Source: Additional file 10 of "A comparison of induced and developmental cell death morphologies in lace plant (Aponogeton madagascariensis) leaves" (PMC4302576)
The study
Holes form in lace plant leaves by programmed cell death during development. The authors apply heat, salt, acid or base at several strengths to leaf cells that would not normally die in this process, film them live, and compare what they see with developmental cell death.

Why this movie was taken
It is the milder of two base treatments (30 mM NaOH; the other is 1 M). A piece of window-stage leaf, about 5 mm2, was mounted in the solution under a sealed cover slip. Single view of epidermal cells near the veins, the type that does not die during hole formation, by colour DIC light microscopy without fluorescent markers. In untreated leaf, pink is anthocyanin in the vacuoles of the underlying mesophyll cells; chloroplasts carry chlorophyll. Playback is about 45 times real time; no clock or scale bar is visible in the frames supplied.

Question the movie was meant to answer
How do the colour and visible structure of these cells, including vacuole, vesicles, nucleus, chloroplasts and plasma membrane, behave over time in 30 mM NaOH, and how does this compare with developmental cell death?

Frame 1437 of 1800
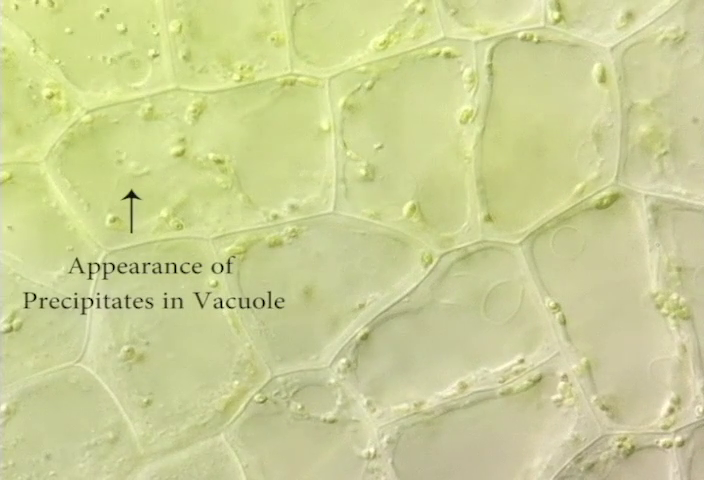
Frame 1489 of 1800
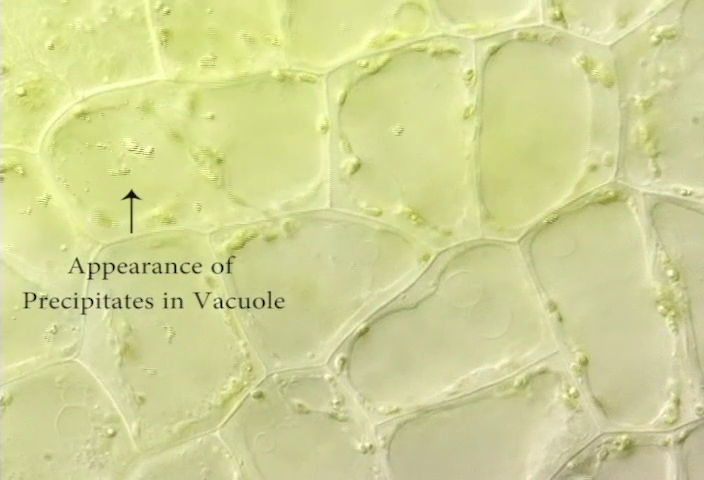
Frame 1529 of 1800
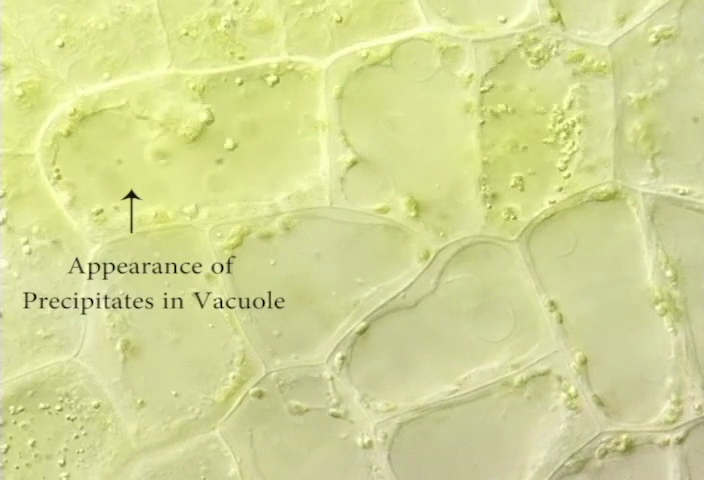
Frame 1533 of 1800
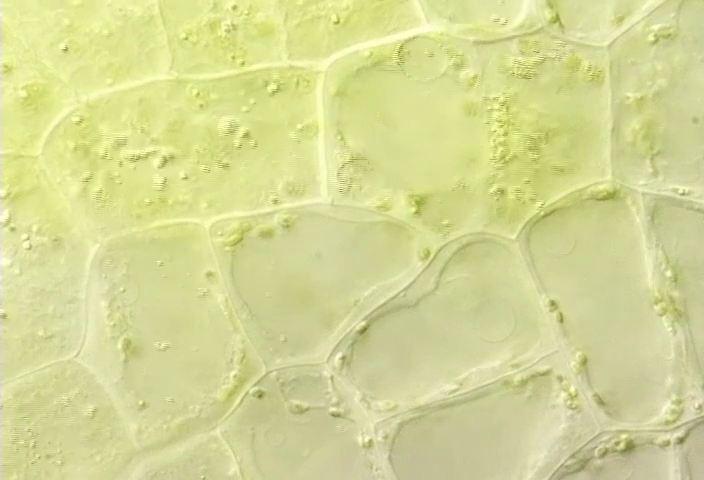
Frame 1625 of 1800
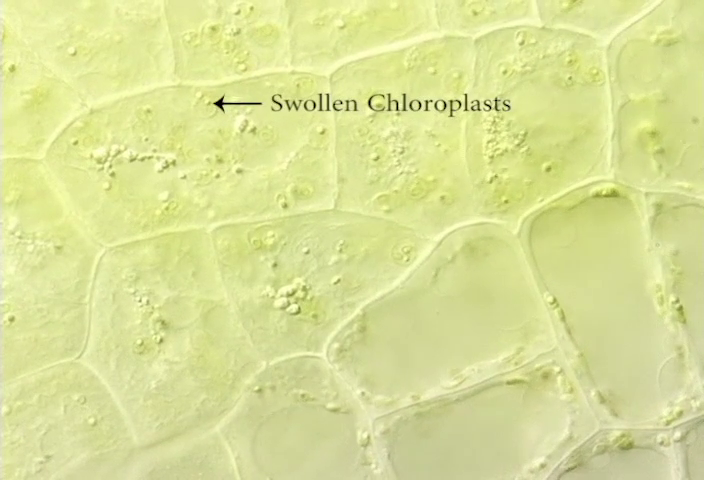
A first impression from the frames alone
The vacuole rounds off inside a turgid cell just before it breaks. The smooth inner boundary leaves the cell corners and becomes rounded, with chloroplasts and pale material in the widened space outside it. At 1540 it is nearly circular while the cell wall still bows outward. Because the outer cell appears pressurised, this is unlike plasmolysis. Water or volume may be moving from vacuole to cytoplasm, so the cytoplasm swells before the tonoplast fails, or the tonoplast may lose its attachment to cortical cytoplasm. It is a possible pre-rupture stage that the authors' labels do not name.

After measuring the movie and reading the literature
Alkali-treated vacuoles round off; no shrinkage shown
In alkali-treated lace plant leaf the large central vacuole became nearly circular before its membrane broke in one of six cells followed and lost some of its corners in four more, but shrinkage was not shown: in the one cell traced, its outlined area stayed the same within error once a small neighbouring compartment was counted.

Mature plant cells are mostly vacuole, and here death is marked by the vacuolar membrane, the tonoplast, giving way. The first reader saw vacuoles round off in cells that looked pressurised, and proposed water passing to the cytoplasm or loss of attachment. Neither can be tested directly: there are no optical sections or membrane markers.

The shape change is real but not general. Of six cells followed, one becomes nearly circular (circularity 0.82 at frame 1381, 0.96 at 1540), four lose some corners, one of them only loosely, and one stays elongated to collapse. A bottom cell is already curved about 350 frames before its collapse. Chloroplasts lie outside the boundary, so it is the tonoplast by position and not a retracted plasma membrane.

Shrinkage is not shown. In the one cell traced, the circle is 10% smaller at 1540, but a separate compartment beneath it, which fills with precipitate first, brings the total within 1% of 1381, against an edge error near 8%. The cell section grew about 11% as its wall bowed into a just-collapsed neighbour. The vacuole's share of the section still fell, from 0.69 to 0.62, so cytoplasm gained area. In the pale cell the edge first moved inward as corner compartments vanished, close to a small focus step, then about 20 px outward before collapse. This was one line in one cell.

Compartment rearrangement plus yielding neighbours is my best account, at about 0.45. It is not simply fusion: compartments vanish with rounding in the pale cell, but in the near-circular cell the lower compartment is still separate. Corners of two cells fill with chloroplast-bearing material that it does not explain. Water transfer (0.2) and loosened attachment (0.2) stay open; section or focus effects have 0.14.

Of five other movies, only leaf sheath at the same dose shows clearly round vacuoles, from its first frame, so rounding does not by itself announce death. One traced vacuole there enlarges 34% as corner vesicles vanish, but becomes less circular. At 1 M, oval vacuoles occur, at least one round from the start. Heat, acid and water movies show no such stage in the frames sampled.

The paper already describes, for this movie, vacuolar enlargement, vesicle collapse or fusion, and precipitates in both before collapse. Figure 4 omits the rounded stage. Shrinkage before collapse is known in invaded rice cells. What is left is an unnamed shape change, complete in one of six cells: low interest.

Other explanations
1. Water moves from vacuole to cytoplasm (first reader), about 0.2. FOR: circle alone 10% smaller; non-vacuolar section rises from about 8,700 to 11,900 px2 with the compartment counted; corners widen in two other cells; inward step in the pale cell. AGAINST: no vacuolar loss beyond error in the one cell traced; later outward move of the pale cell's edge. Not excluded, as volume is unmeasured.
2. Loss of cortical attachment, tonoplast rounds at constant volume (first reader's alternative), about 0.2. FOR: constant traced area with rising circularity (1 cell) and loss of strands in the labelled cell. AGAINST: nothing direct; untested.
3. Focus or a different section through a curved vacuole, about 0.14 as main cause. FOR: step and sharpness loss near 1453-1465, coincident with the pale cell's change; curved edges elsewhere long before death. AGAINST: cell-by-cell timing, and the central change at 1522-1540 has no matching sharpness step.
4. Plasma membrane retraction, about 0.01. AGAINST: chloroplasts outside the boundary, bowed wall; paper reports none.

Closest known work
Nearest, PMC4302576 (opened in passages): same movie; vesicle collapse or fusion, vacuolar enlargement and precipitates before collapse. New here: an unnamed shape change, near-circular in 1 of 6 cells, and that a separate compartment fills with precipitate before the main vacuole in that cell.
PMC3466136 (opened in passages): developmental death in the same leaf; vacuole swells and flattens the nucleus, then tonoplast ruptures. No alkali; rounding not in the passages read.
PMC4694143 (opened in passages): tonoplast and cytosol markers in invaded rice cells; vacuole shrinks over 2-3 h as cytosol fills the cell, then collapses. This is the first reader's proposed sequence, in another system with another cause.
PMC1190192 (opened in passages): convex plasmolysis gives a round protoplast with PM leaving the wall, unlike here.

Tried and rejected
Plasmolysis: rejected (chloroplasts outside the edge). Universal pre-rupture stage: rejected (1 of 6 near-circular, 1 of 6 none). Refocus as sole cause: made less likely, not excluded. Vacuolar shrinkage: not shown, not excluded. Fusion as the cause in every cell: withdrawn, since the compartment is still separate in the central cell. Searches gave no alkali precedent, but cover open titles and abstracts only. Limits: hand traces by one observer in one main-movie cell (3 frames) and one file 11 cell (4 frames), no blind repeat, every third frame decoded, one optical plane; areas not traced in the other five cells.

